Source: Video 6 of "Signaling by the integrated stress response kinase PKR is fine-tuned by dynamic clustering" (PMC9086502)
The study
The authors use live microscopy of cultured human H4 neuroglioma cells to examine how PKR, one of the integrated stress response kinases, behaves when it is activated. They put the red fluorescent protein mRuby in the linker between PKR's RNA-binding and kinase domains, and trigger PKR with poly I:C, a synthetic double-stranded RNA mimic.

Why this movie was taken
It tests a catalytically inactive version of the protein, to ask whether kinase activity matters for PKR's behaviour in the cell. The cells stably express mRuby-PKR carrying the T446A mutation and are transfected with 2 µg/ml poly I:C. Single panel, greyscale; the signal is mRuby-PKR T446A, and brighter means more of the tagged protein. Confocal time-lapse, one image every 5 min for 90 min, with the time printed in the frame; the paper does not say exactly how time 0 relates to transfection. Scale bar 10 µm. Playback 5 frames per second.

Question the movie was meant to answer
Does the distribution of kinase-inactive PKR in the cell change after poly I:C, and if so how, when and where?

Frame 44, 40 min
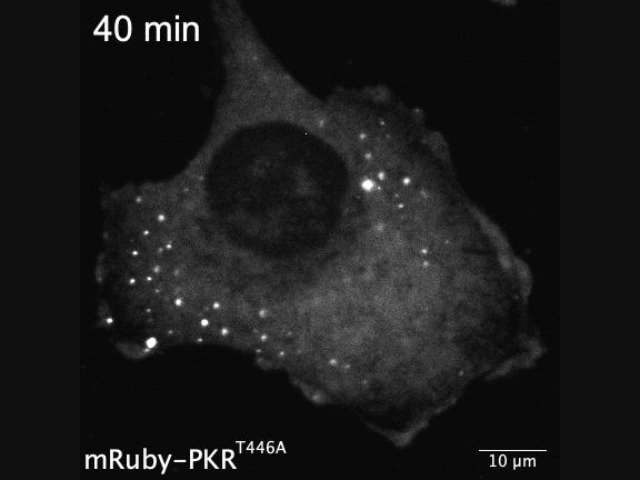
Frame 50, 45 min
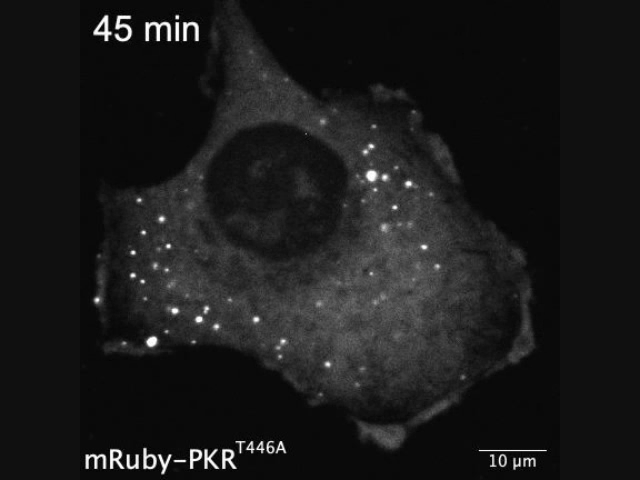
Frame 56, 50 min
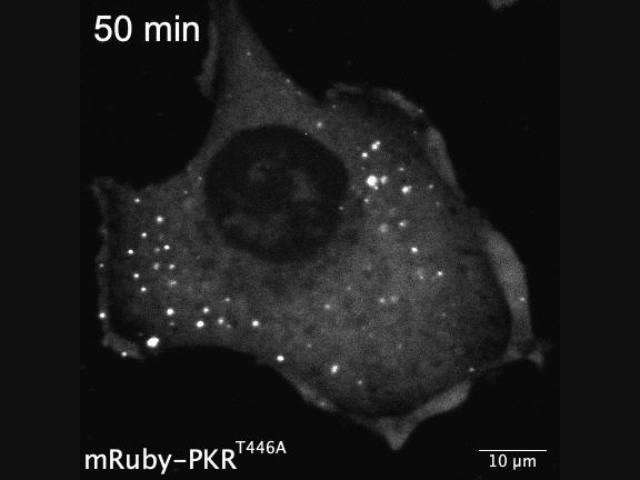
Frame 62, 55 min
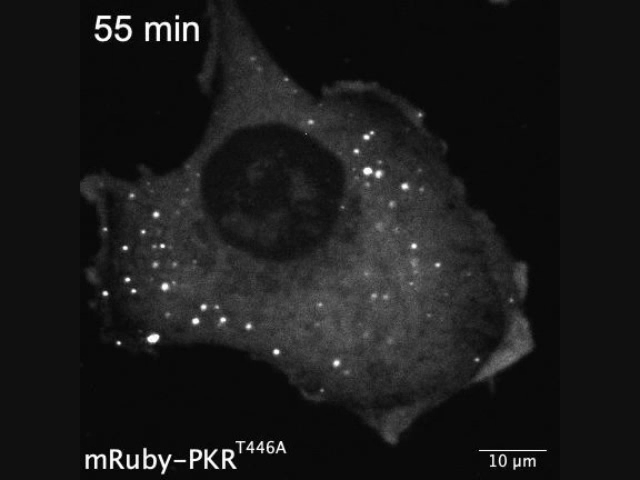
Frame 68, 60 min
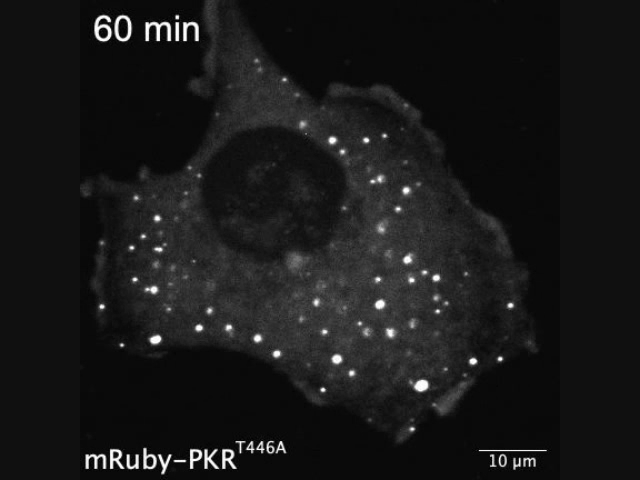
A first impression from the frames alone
PKR T446A clusters in discrete regional waves rather than cell-wide. Seen: about 30 clusters fill the left lobe by 35 min while the rest of the cytoplasm stays nearly blank. A second group appears across the nucleus at 40 min. The broad lobe switches on only between 55 and 60 min, although soluble PKR fills the whole cell. Established: soluble cytosolic protein should mix across a cell within about a minute or so, so PKR supply should not differ by region for 25 min. Inference: the local limiting factor is probably accessible dsRNA, delivered by separate local endosome or lipoplex escape events. If so, PKR clusters would act as a spatial record of RNA delivery. A slow RNA front through crowded cytoplasm, or local cofactor differences, are alternatives.

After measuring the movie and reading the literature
PKR clusters light up one cell region first
In one cell given artificial double-stranded RNA, clusters of the RNA sensor PKR filled one side first and other parts 5 to 25 minutes later; a second movie, of one other cell, suggests why, because in two of three events a new large cluster was accompanied by a brief gain of PKR nearby but not far away, although the RNA itself was never imaged.

What cannot be settled comes first. No movie labels the RNA, marks broken endosomes, scans in depth or supplies RNA evenly, so the cause of regional clustering stays inference.

The pattern itself is partly right. In the single T446A cell (1 of 1; 19 images), 21 bright clusters filled the left lobe by 35 min with 3 elsewhere, tighter than all 2,000 random draws. A second group formed across the nucleus at 40 min (p=0.0015). The claimed third wave is wrong as stated: the broad lobe already held 5-13 bright clusters at 40-55 min, and those added at 60 min were not clumped (p=0.27). It did gain sharply in amount, with existing clusters growing 3.7-fold against 1.1-fold on the left. So 2 of 3 waves are regional in placement.

PKR supply is an unlikely cause. Soluble PKR fell everywhere together at 60 min, and the lobe that gained last had the most. The nucleus looked unchanged, which argues against refocusing without excluding it.

Among other movies the pattern repeats in 2 of 5 opened, one weakly. In V1 local bursts are visible by eye, yet 1 of 8 testable minutes passes the clumping test. V7 and V8 fill within one 5-min step. V9 could not be scored.

V3 gave the best test, because P bodies already surround the nucleus and can act as detectors. When a large P-body-free PKR cluster appeared at 25 min, near P bodies gained PKR and far ones hardly did (rho -0.73, p=0.0002). Around 60 min a second large cluster did the same more weakly (rho -0.65, p=0.005, uncorrected). A third at 80 min did not (p=0.45). That is 2 of 3 events in one cell. The best-fitting origin of the first lies 5-13 um from the large cluster, and brightness does not fall with distance in any main-movie wave, so the large cluster is not shown to be the source.

I put separate local RNA entries at about 60%. Lipofectamine 2000 was used, and its siRNA cargo escapes in discrete events, though siRNA then spreads in about 20 s, which longer or captured RNA would have to avoid.

The source paper counts clusters and describes two size classes, but the text and figures I read (1-5, S2-S4) do not say where they start. Corbet and colleagues showed PKR foci forming as poly I:C enters and lying where translation repression begins. What remains new is the sequence of regional groups and the brief P-body halo. Labelled poly I:C with a galectin reporter every 10 s in 3D would decide it.

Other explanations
1. One RNA front crossing slowly: about 15%. For: dim broad-lobe clusters at 40-55 min could be slow spread; 5-min steps cannot order them. Against: left clusters stayed at 20-23 from 35 to 60 min; the upper-right group formed around a separate large cluster some 39 um away; in V3 the gradient was gone within about 4 min.
2. Local readiness (P bodies, cofactors, PKR supply): about 12%. For: dsRNA-binding partners unmeasured. Against: P bodies were all round the nucleus in V3 beforehand; soluble PKR is higher in the broad lobe, which gained last; FRAP recovers within about 10 s (Fig. 1I).
3. Focus or single-plane sampling: about 9%. For: no z-stack, 40x air objective. Against: stable nuclear sharpness, and soluble PKR fell as clusters grew.
4. Chance or coarsening: about 4%. Against: p<0.0005 at 35 min. For: later waves are not clumped.

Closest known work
Nearest: PMC9388085 (Corbet 2022; opened in passages). Same: PKR foci contain transfected poly I:C, PKR joins dsRNA foci as poly I:C enters in live cells, and foci lie where translation repression begins. Different, so left as new: successive regional groups within one cell, and brief distance-ordered PKR gain at P bodies. Its SI movies and figures were not seen, so it may show regional onset.
PMC9968291 (opened in passages). Same: Lipofectamine 2000 siRNA escapes in discrete events. Different: siRNA evens out over the cytoplasm in about 20 s, which counts against lasting regionality unless poly I:C is slower or captured; no PKR.
PMC12217163 (abstract only): only a small fraction of RNA leaves galectin-marked endosomes.
PMC9086502 (source, opened): as above.

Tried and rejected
Low-threshold detector counted texture (312 'spots' at time 0). Stricter one still took edge ruffles (8-11 at 0-20 min), so only bright clusters were used. Brightness against distance from the large cluster: null in 3 of 3 main-movie waves. V7/V8: 1 of 7 usable frames significant (V7 60 min, rho -0.36, p=0.011). V1 clumping: 1 of 8 testable minutes; neighbour cell enters the box. V3 event 3: null. Event 2 was found by eye, outside the first search box, then tested over 20 windows; 3 were significant, all spanning 58-62 min and overlapping, so p=0.005 is uncorrected. V3 alternative origins: one also negative (rho -0.46, p=0.03), one positive (0.47, p=0.03), two null at 26 min. Untracked event-1 ratio gave the same direction (rho -0.64 and -0.67). Near groups hold only 3-5 P bodies. V3 red at P bodies before clustering may be bleed-through, so only change was used. Nuclear-area segmentation failed.

